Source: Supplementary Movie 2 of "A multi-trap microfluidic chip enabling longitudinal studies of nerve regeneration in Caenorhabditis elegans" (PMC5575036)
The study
The authors build a microfluidic chip with 20 tapered channels that hold living C. elegans for laser cutting of single axons, then house and feed them for 24 h and image them again. They use it to study regrowth of two touch receptor neurons, ALM (mid-body) and PLM (near the tail).

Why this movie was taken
It is part of testing how trapped worms are held for laser surgery on PLM. The worm is in a channel, in buffer with a low dose (0.625 mM) of the anaesthetic levamisole; a companion movie shows a worm without it. Single greyscale fluorescence view, real time. The strains used carry mec-4::gfp, which labels six touch receptor neurons with GFP; the exact strain and stage in this movie are not stated (surgery was done on L4 larvae). No clock, scale bar or labels are visible in the frames supplied. Many frames in the file are repeats.

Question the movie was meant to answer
How much, if at all, does the tail region with the labelled PLM neuron move while the worm is held in the channel with levamisole?

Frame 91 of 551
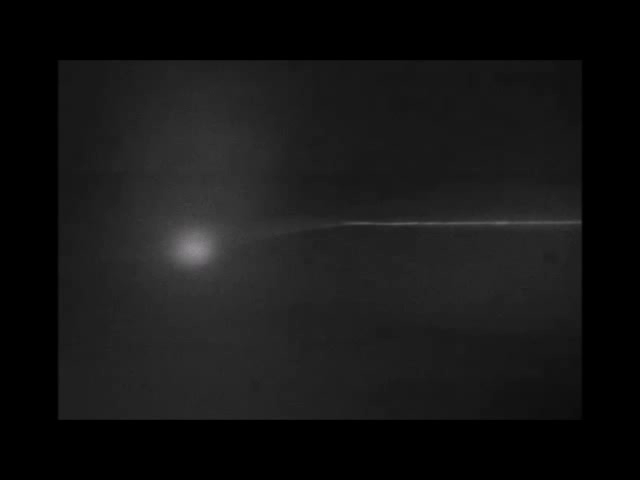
The tail of a living worm is held in the channel, and one touch receptor neuron, almost certainly a PLM, marks its position. GFP driven by the mec-4 promoter fills the cell, showing a rounded cell body and one long process, the axon, which in PLM runs toward the head. From other work, PLM lies close beneath the cuticle, attached to the epidermis, and senses gentle touch to the posterior body through MEC-4 channels. Because it is anchored to the body wall, it is carried along when the muscles bend or shorten the tail.

Levamisole activates acetylcholine receptors on body-wall muscle and drives sustained contraction, so the worm stiffens rather than relaxes. The test is whether a low dose plus the channel walls hold the axon still enough to cut with a laser.

At this moment the axon is intact and nearly straight over its sharp stretch, so this part of the tail is not strongly bent. The cell body and the adjoining axon are blurred, probably because they lie at a different depth, since motion would be expected to smear the round soma in one direction. The crisp axon argues against fast sideways movement during this exposure, but one frame cannot show whether the tail is still.

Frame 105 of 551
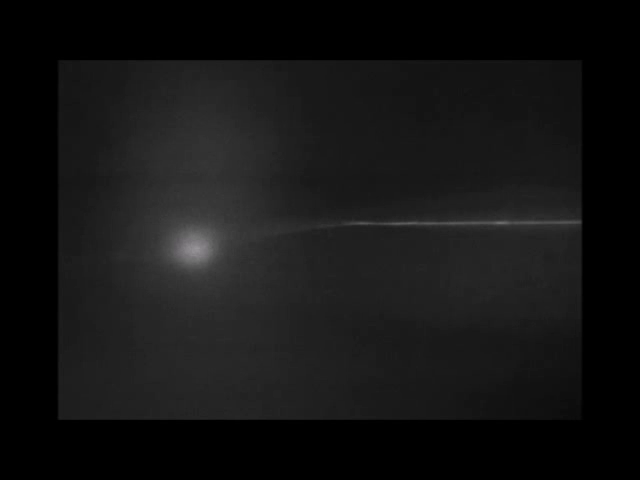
The tail holds still over this interval. The PLM cell body keeps its place, and the axon stays along the same line without bending or sliding lengthwise, as brighter spots along it also hold their positions. Because the neuron is carried by the body wall, this means that the muscles beneath are neither bending nor visibly shortening this stretch of tail. Steady muscle tone under levamisole, with the channel walls limiting bending, would probably produce this, but a pause in an otherwise active worm would look the same, and this movie alone cannot separate drug from channel.

The soma stays blurred and round while fixed in place, which strengthens the earlier reading that it lies out of focus rather than moving. The axon also keeps its focus over most of its sharp length, so there is little sign of the tail rolling or shifting in depth. The interval is short and the file repeats frames, so slower or occasional movements remain untested.

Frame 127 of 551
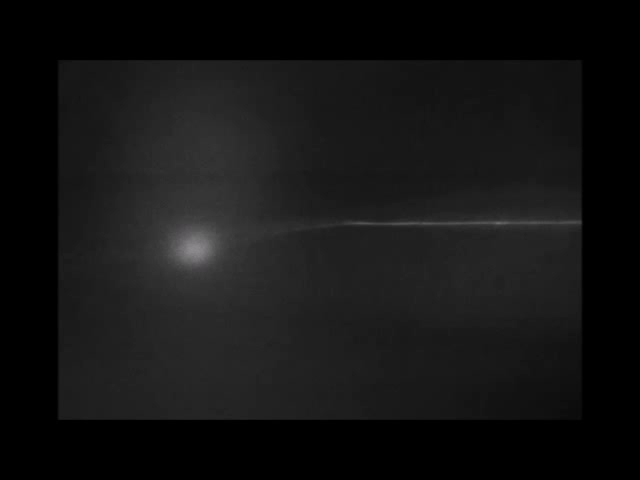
The tail stays still, with the PLM cell body and axon keeping their positions and no change larger than the flicker between neighbouring frames. The soma also keeps its distance from the point where the axon comes into focus and from the bright spots farther along it, so the body-wall muscles are not visibly shortening or bending the tail here.

This extends the stillness and makes a momentary lull between movements somewhat less likely, though repeated frames leave the true duration uncertain. Sustained levamisole-driven muscle tone within the channel remains the probable cause. One movement not yet excluded is the posterior body contraction of the defecation cycle, which in feeding worms recurs roughly every 45 to 50 seconds and would pull the tail lengthwise. It may be infrequent or absent in a worm held in buffer without food, so its absence over a short stretch says little about the drug.

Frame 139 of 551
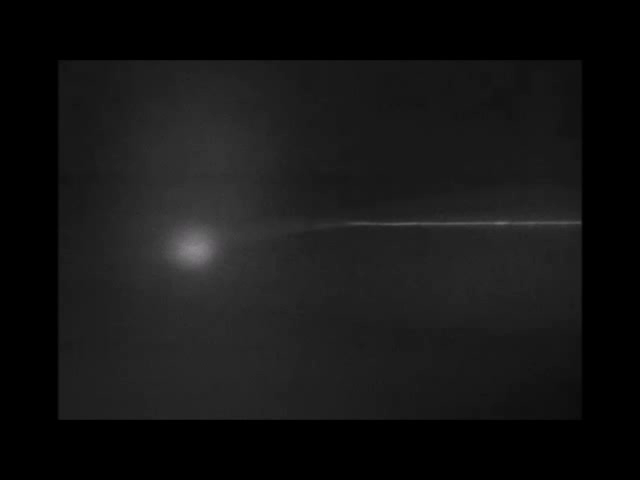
The tail remains held, and the PLM neuron shows no bend or lengthwise pull from the body-wall muscles. Late in the interval the axon stretch beside the soma becomes fainter and more diffuse and the soma looks a few per cent broader, while the axon farther toward the head stays sharp, straight and on the same line. The soma's displacement in the plane stays within the flicker.

A small roll or lift of the tail could blur this end of the neuron, but it is not the best explanation. The softening arrives in a single step together with a brightening of the whole view, including areas beside the channel that hold no worm, so a change in exposure or image compression probably accounts for it. Residual muscle activity would be expected to move the anchored soma as well, and it does not. The reading of a stable depth therefore stands, with very small movements in depth still beyond what this view can resolve.

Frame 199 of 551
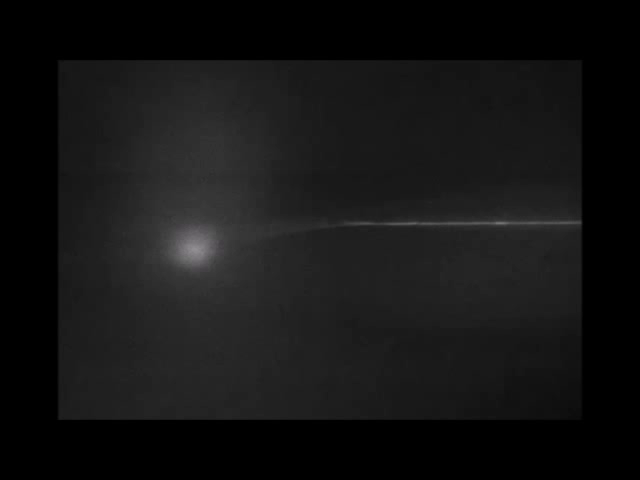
The tail stays still through the longest stretch compared so far. The PLM cell body remains in place, and the brighter spots along the axon keep their spacing from it, so the body-wall muscles are neither bending this region nor visibly shortening it.

The axon next to the soma, softened at the end of the last interval, becomes distinct again early in this one and then varies slightly, with no steady trend and no movement of the soma to match. That coming and going fits compression or changing exposure better than residual muscle activity, although very small movements in depth cannot be excluded.

Stillness fits sustained levamisole-driven muscle tone in a body confined by the channel, but the relative contribution of each remains untested here. For surgery, what matters is that the sharply focused axon, still intact, offers a steady target over this interval. Rare contractions could still occur later.

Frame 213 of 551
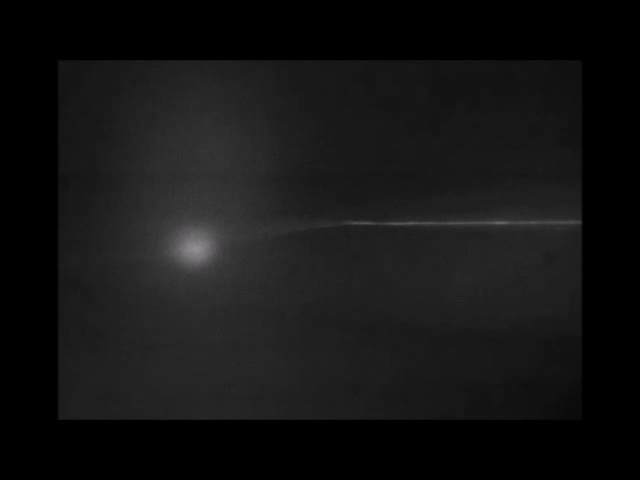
The tail is still held, and no muscle contraction shows in the PLM neuron. The cell body keeps its distance from the point where the axon comes into focus, and the axon stays straight with its brighter spots in place, so the body wall carrying it has neither shortened nor bent. Any sideways displacement is no larger than the flicker between frames and appears equal at soma and axon, so it gives no evidence of local muscle activity.

The axon next to the soma again varies slightly in clarity without the soma moving or broadening, which further weakens the idea of a roll or lift of the tail. Steady levamisole-driven tone within the channel walls remains the probable explanation. This short interval adds little to the test for rare contractions.

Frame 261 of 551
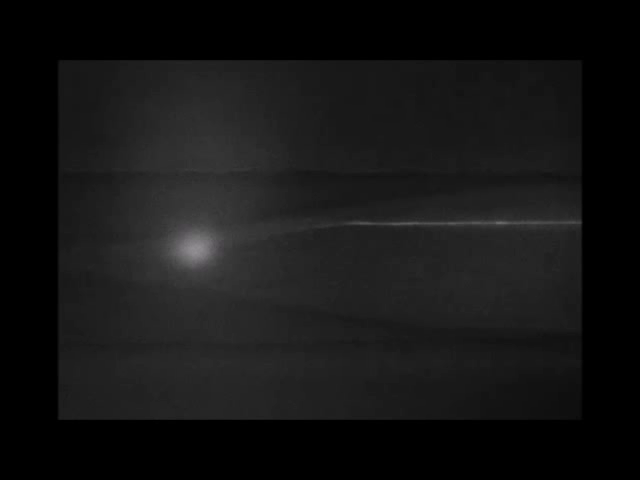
The tail remains still: the PLM cell body and the bright spots along its axon keep their places, so the body-wall muscles neither shorten nor bend this region. What is new is anatomical context. Faint edges, probably the tail's outline, converge from the sharp axon toward the soma, between two parallel lines that are probably the channel walls. They strengthen together in one step while the neuron stays fixed, so this is most likely some transmitted light reaching the camera along with the GFP signal, rather than movement.

The body widening along the axon supports its headward direction. The taper may also explain the blurred soma: PLM follows the body wall, which would curve to another depth as the tail narrows.

If these outlines are right, the walls do not grip the tail closely around the soma, which qualifies my earlier emphasis on wall confinement there. Stillness in that gap probably depends more on levamisole-driven muscle tone and on the wider body being held farther forward, though a quiet worm remains possible.

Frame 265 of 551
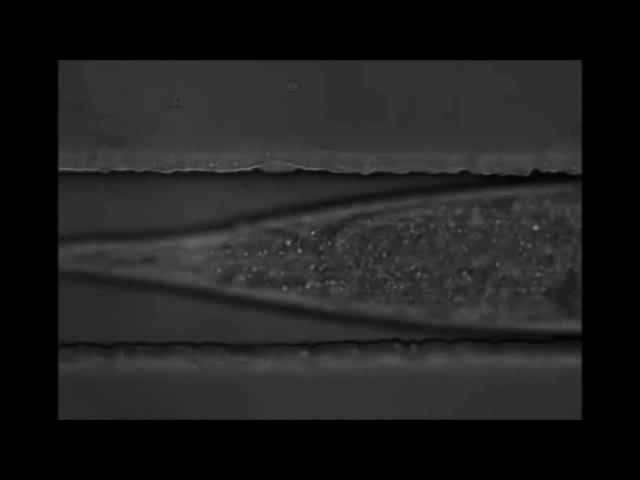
The tail has stayed in place while the view switched from GFP fluorescence to transmitted light, so the PLM's disappearance reflects the change of illumination, not loss of the neuron. The tapered outline matches the faint edges seen while transmitted light was only starting to mix in, which confirms them as the worm's body.

The anatomy now supports the PLM identification: the soma's earlier position falls inside the narrowing tail, just behind the granule-rich tissue. Those granules are probably mostly intestinal gut granules and lipid droplets, and PLM cell bodies are known to sit in the lumbar ganglia near the end of the gut.

The body nearly fills the channel farther forward, but buffer separates the tapering tail from both walls. The tail therefore has room to bend, so its stillness probably depends on levamisole-driven muscle tone plus the hold farther forward. Cuticle and granules keep their positions in the brief transmitted-light view, too short to exclude rare contractions.

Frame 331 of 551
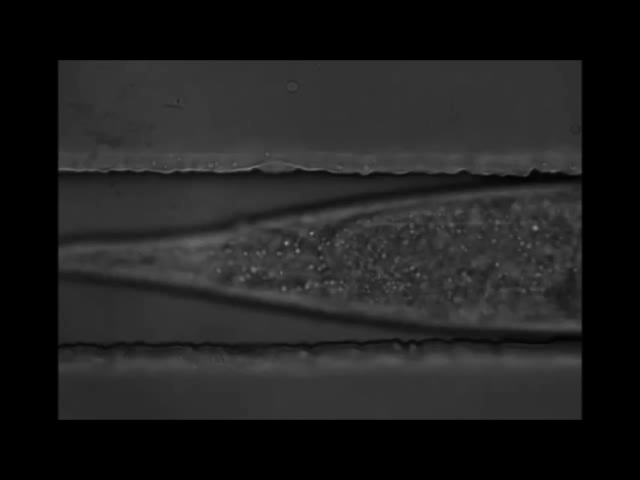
The tail is still held, and the body wall shows no contraction: the cuticle keeps its outline against the channel walls, and the tapering part does not bend despite the buffer on both sides of it. This extends the brief transmitted-light view and fits sustained levamisole-driven muscle tone, together with the hold on the wider body farther forward.

The tissue inside is not perfectly still. Early in the interval, a group of granules near the hind end of the gut shifts tailward by about a third of one granule's width, then holds. The very hindmost granules do not join the shift, and those farther forward show no lasting one, so it is a small local deformation of the gut region rather than movement of the worm. A slight settling of the intestine, or weak tension in the muscles around the hindgut, could do this without moving the cuticle; a small focus change or compression could also contribute. The granules do not report directly on PLM, which is attached to the epidermis and out of view here. No strong defecation-type contraction appears, but the duration is uncertain.

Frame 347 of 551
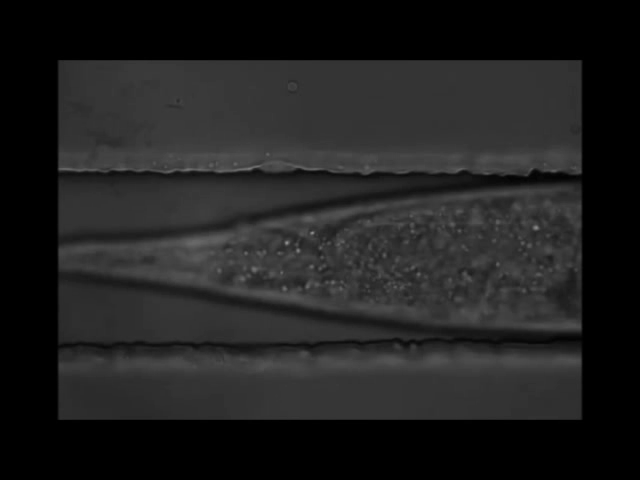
The tail is still held: neither the cuticle nor the tissue inside it moves beyond flicker. The granules near the hind end of the gut, which seemed to step tailward in the last interval, keep their spacing from one another and from the body wall, neither continuing nor springing back. A hindgut muscle twitch that relaxed would be expected to let them return, so this slightly favours a one-off settling of the intestine, or a small focus or compression change, over ongoing muscle activity. A sustained contraction could also hold them there.

The body-wall muscles show no bending or shortening, even where buffer leaves the tail room to bend, which still fits steady levamisole-driven tone plus the hold farther forward. PLM is not visible in transmitted light, so its stability is inferred from the body wall that carries it. This short interval adds little about rare contractions.

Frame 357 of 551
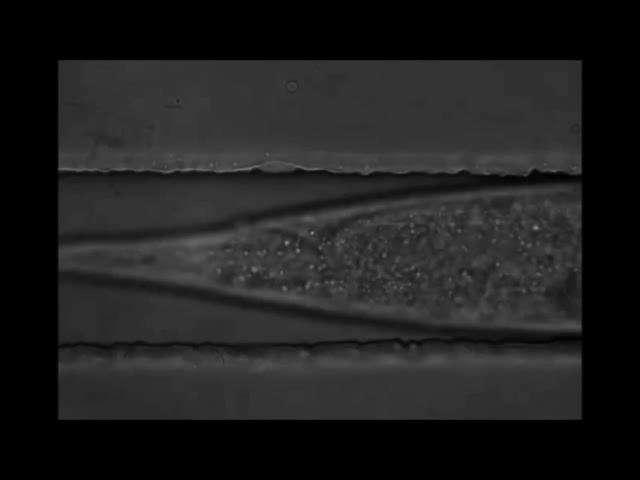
The tail did not visibly move over this short interval. The cuticle keeps its distance from both channel walls, and the gut granules hold the positions they had after their possible tailward step, so the body-wall muscles show no bending or shortening and the intestine shows no rebound.

The clear tissue behind the gut reports on the narrowest part of the tail in view. A small dark feature within it, somewhat more than one blurred soma width tailward of where the PLM cell body lay in fluorescence, stays in place relative to both the cuticle and the hindmost granules. The narrow tail therefore shows no separate twitch where buffer leaves it room to move. Slight changes in the feature's contrast come and go without displacement, as compression would cause.

This still fits steady levamisole-driven muscle tone plus the hold farther forward, but adds little about rare contractions.

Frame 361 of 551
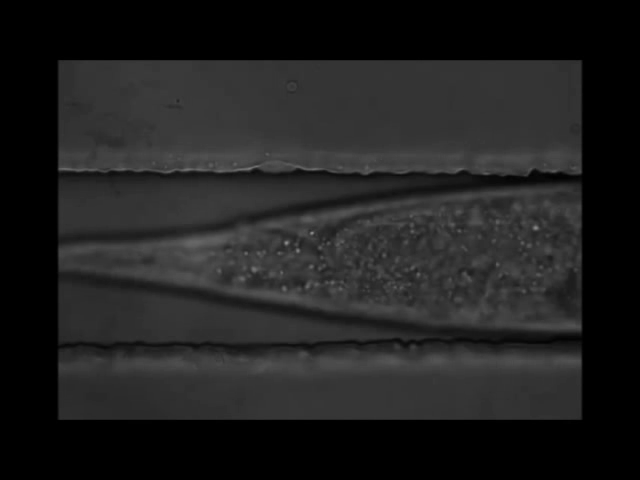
The tail did not visibly move over these few frames, so the body-wall muscles show no new bending or shortening. The cuticle keeps its distance from both channel walls, and the hindmost gut granules hold their spacing from one another and from the small dark feature in the narrow tail behind them.

That dark feature softens slightly, but so do marks on the chip outside the worm, which points to image compression rather than tissue shifting in depth. The granules still show no rebound from their possible tailward step. Steady levamisole-driven muscle tone plus the hold on the wider body remains the probable explanation, and so short an interval cannot test for rare contractions.

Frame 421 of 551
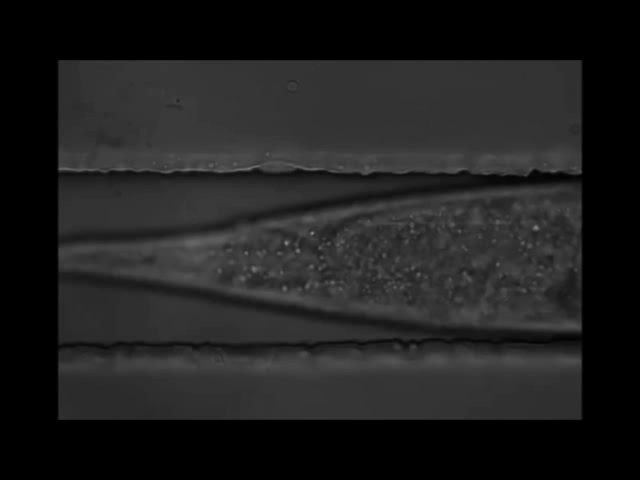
The tail remains held through a longer stretch than the last few intervals, and no body-wall muscle contraction shows. The cuticle keeps its distance from both channel walls, including along the narrow tail where buffer leaves it room to bend. The small dark feature in the clear tissue behind the gut, tailward of where the PLM cell body lay in fluorescence, also stays put.

The gut granules keep their pattern both near the hind end and farther forward, so the intestine is neither pulled lengthwise nor squeezed, as a defecation-type contraction would do. They also show no rebound or second step, which leaves the earlier tailward shift as at most a single small event; a held contraction of the hindgut muscles is still possible but has no direct support.

Steady levamisole-driven muscle tone plus the hold farther forward remains the probable cause, although repeated frames may make this quiet period shorter than it appears.

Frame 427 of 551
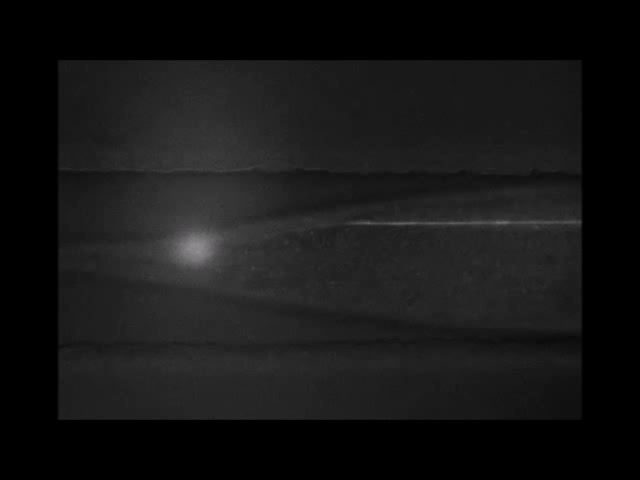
The PLM neuron is visible again because the view has returned to GFP fluorescence with some transmitted light still mixed in, and the tail carrying it has hardly moved. The cuticle outline keeps its taper and its distance from the channel walls across the switch. The cell body again lies just behind the granule-rich gut, within about a fortieth of its blurred width of its usual place before the switch and very slightly headward of it, and the axon is unbroken and straight along its sharp stretch. This gives direct support for the stability previously inferred from the body wall: the anchored neuron shows no sign of having been pulled or bent while it was out of view.

The soma is still blurred while the axon is sharp, so their difference in depth seems to have persisted, with little sign of a lasting roll.

Levamisole-driven muscle tone plus the hold farther forward remains the probable cause, though a brief movement that reversed between views would be missed.

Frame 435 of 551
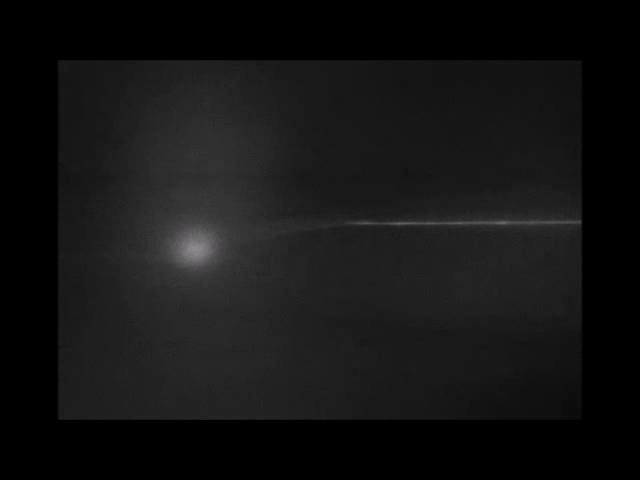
The tail is still held. Transmitted light has dropped out and left GFP fluorescence alone, so the cuticle and gut granules have faded from view without the worm moving. The PLM cell body keeps its place through the change, and the axon comes into focus at the same point, with its brighter spots at the same distances from the soma. The body wall carrying the neuron has therefore neither visibly shortened nor bent.

With the background light gone, the dim axon stretch next to the soma shows again as a diffuse, gently curved line leading into the sharp part, with no obvious gap. That curve slopes in the same direction as the tapering cuticle seen just before, so it probably reflects PLM following the narrowing body wall as it changes depth, rather than a muscle-driven bend.

Steady levamisole-driven tone plus the hold farther forward remains the probable cause; so short an interval adds little about rare contractions.

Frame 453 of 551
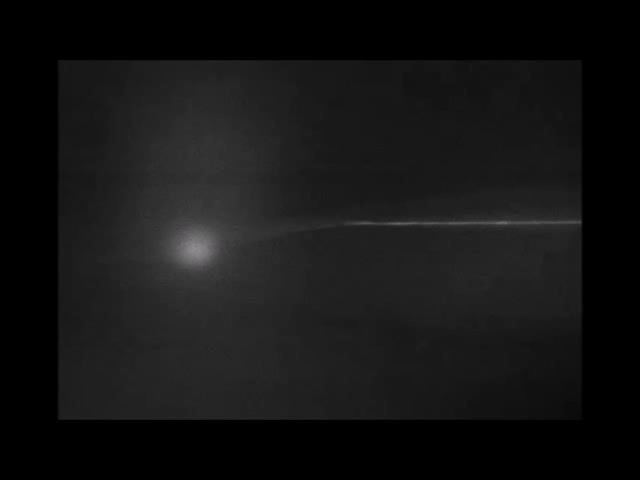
The tail remains still, with no body-wall muscle contraction showing in the PLM neuron. The cell body stays in place, the axon comes into focus at the same point, and its brighter spots hold their distances from the soma, so the anchored neuron is neither pulled lengthwise nor bent.

The dim axon stretch beside the soma becomes slightly more distinct and keeps its gentle slope. A faint, broad glow around the sharp axon, widening toward the head, also stands out a little more. It is probably weak gut autofluorescence or scattered GFP light from within the body. Both change without the soma moving or sharpening, so compression or background light explains them better than a roll of the tail.

Soma GFP does not visibly fade, so the neuron remains an intact, steady target. This adds a little to the case for sustained levamisole-driven tone with the hold farther forward, but cannot exclude rare contractions.

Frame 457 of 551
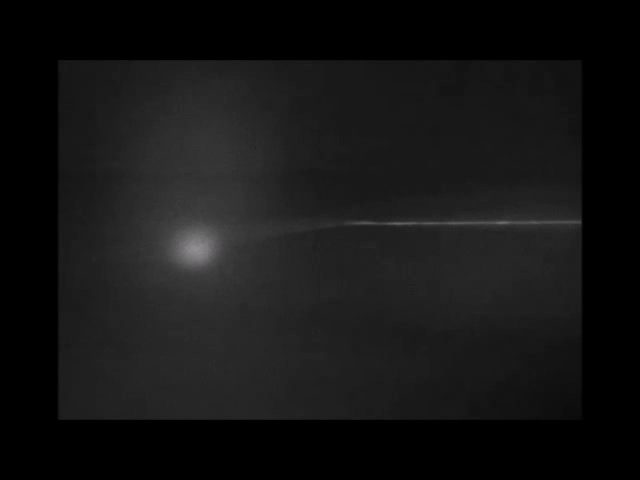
The tail did not visibly move over these few frames. The PLM cell body stays in place, the axon comes into focus at the same point, and its brighter spots keep their distances from the soma, so the body-wall muscles are neither bending nor shortening the region that carries the neuron.

The dim axon stretch beside the soma and the broad glow around the sharp axon, which had become slightly clearer in the last interval, now soften a little again. A lasting roll of the tail would be expected to hold that change and alter the soma's blur, but the soma looks the same, which further favours compression or background light.

Steady levamisole-driven muscle tone plus the hold farther forward remains the probable cause, and so short an interval cannot test for rare contractions.

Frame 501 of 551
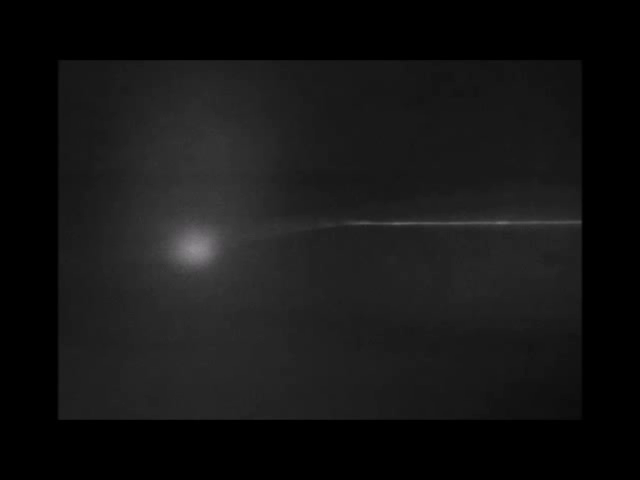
The tail stays still through a longer run of frames than the last few intervals, and the PLM neuron shows no pull or bend from the body-wall muscles. The cell body keeps its place, the axon comes into focus at the same point, and its brighter spots hold their distances from the soma up to the edge of view, so the body wall carrying the neuron is neither shortening nor swinging into the buffer beside it.

GFP in the soma and axon rises and falls only within flicker, with no steady loss, so bleaching is not evident. The soma's blur and the axon's sharpness are also essentially unchanged, which argues against a shift of the tail in depth.

This second fluorescence stretch now resembles the first, which fits sustained levamisole-driven tone plus the hold farther forward better than a brief lull. Rare contractions remain possible, since repeated frames leave the true duration uncertain.

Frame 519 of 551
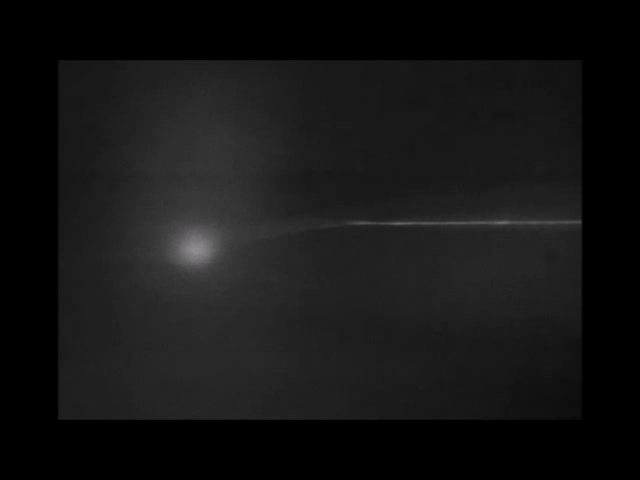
The tail did not visibly move over this short interval, and the PLM neuron shows no pull or bend from the body-wall muscles. The cell body stays in place, the axon comes into focus at the same point, and its brighter spots keep their distances from the soma.

The dim axon stretch closest to the soma becomes less distinct, while the part leading into the sharp axon keeps its line. Because the soma neither moves nor changes its blur, compression explains this better than a roll of the tail or any damage to the axon. GFP in the soma stays at the same level within flicker, so the neuron still shows no fading.

Steady levamisole-driven muscle tone plus the hold farther forward remains the probable cause, but this interval adds little to the test for rare contractions.

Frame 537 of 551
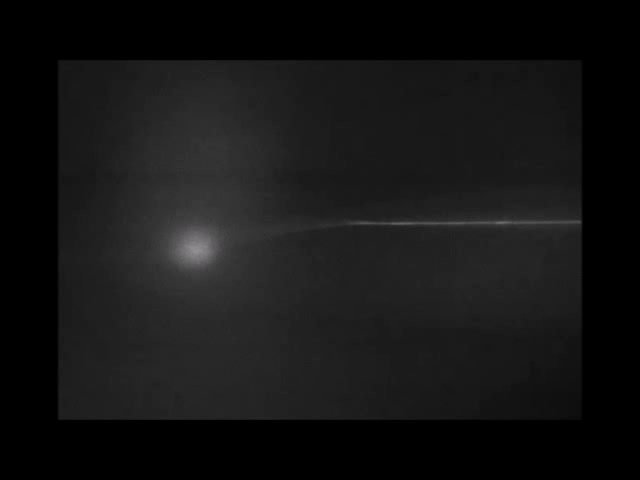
The tail did not visibly move over this interval, and no body-wall muscle contraction shows in the PLM neuron. The cell body keeps its place and its blur, the axon stays on the same line, and its bright spots hold their distances from the soma within flicker, so the body wall carrying the neuron is neither shortening nor bending.

The axon's bright spots look slightly softer by the end, and the dim stretch beside the soma varies in clarity. Neither change comes with a shift of the soma, so compression explains them better than a roll of the tail or a change in the axon itself.

Near the end of the movie, any displacement of PLM in the fluorescence views has stayed far below one soma width. This fits sustained levamisole-driven tone plus the hold farther forward, but separating drug from channel needs the companion movie without levamisole, and rare contractions remain untested.

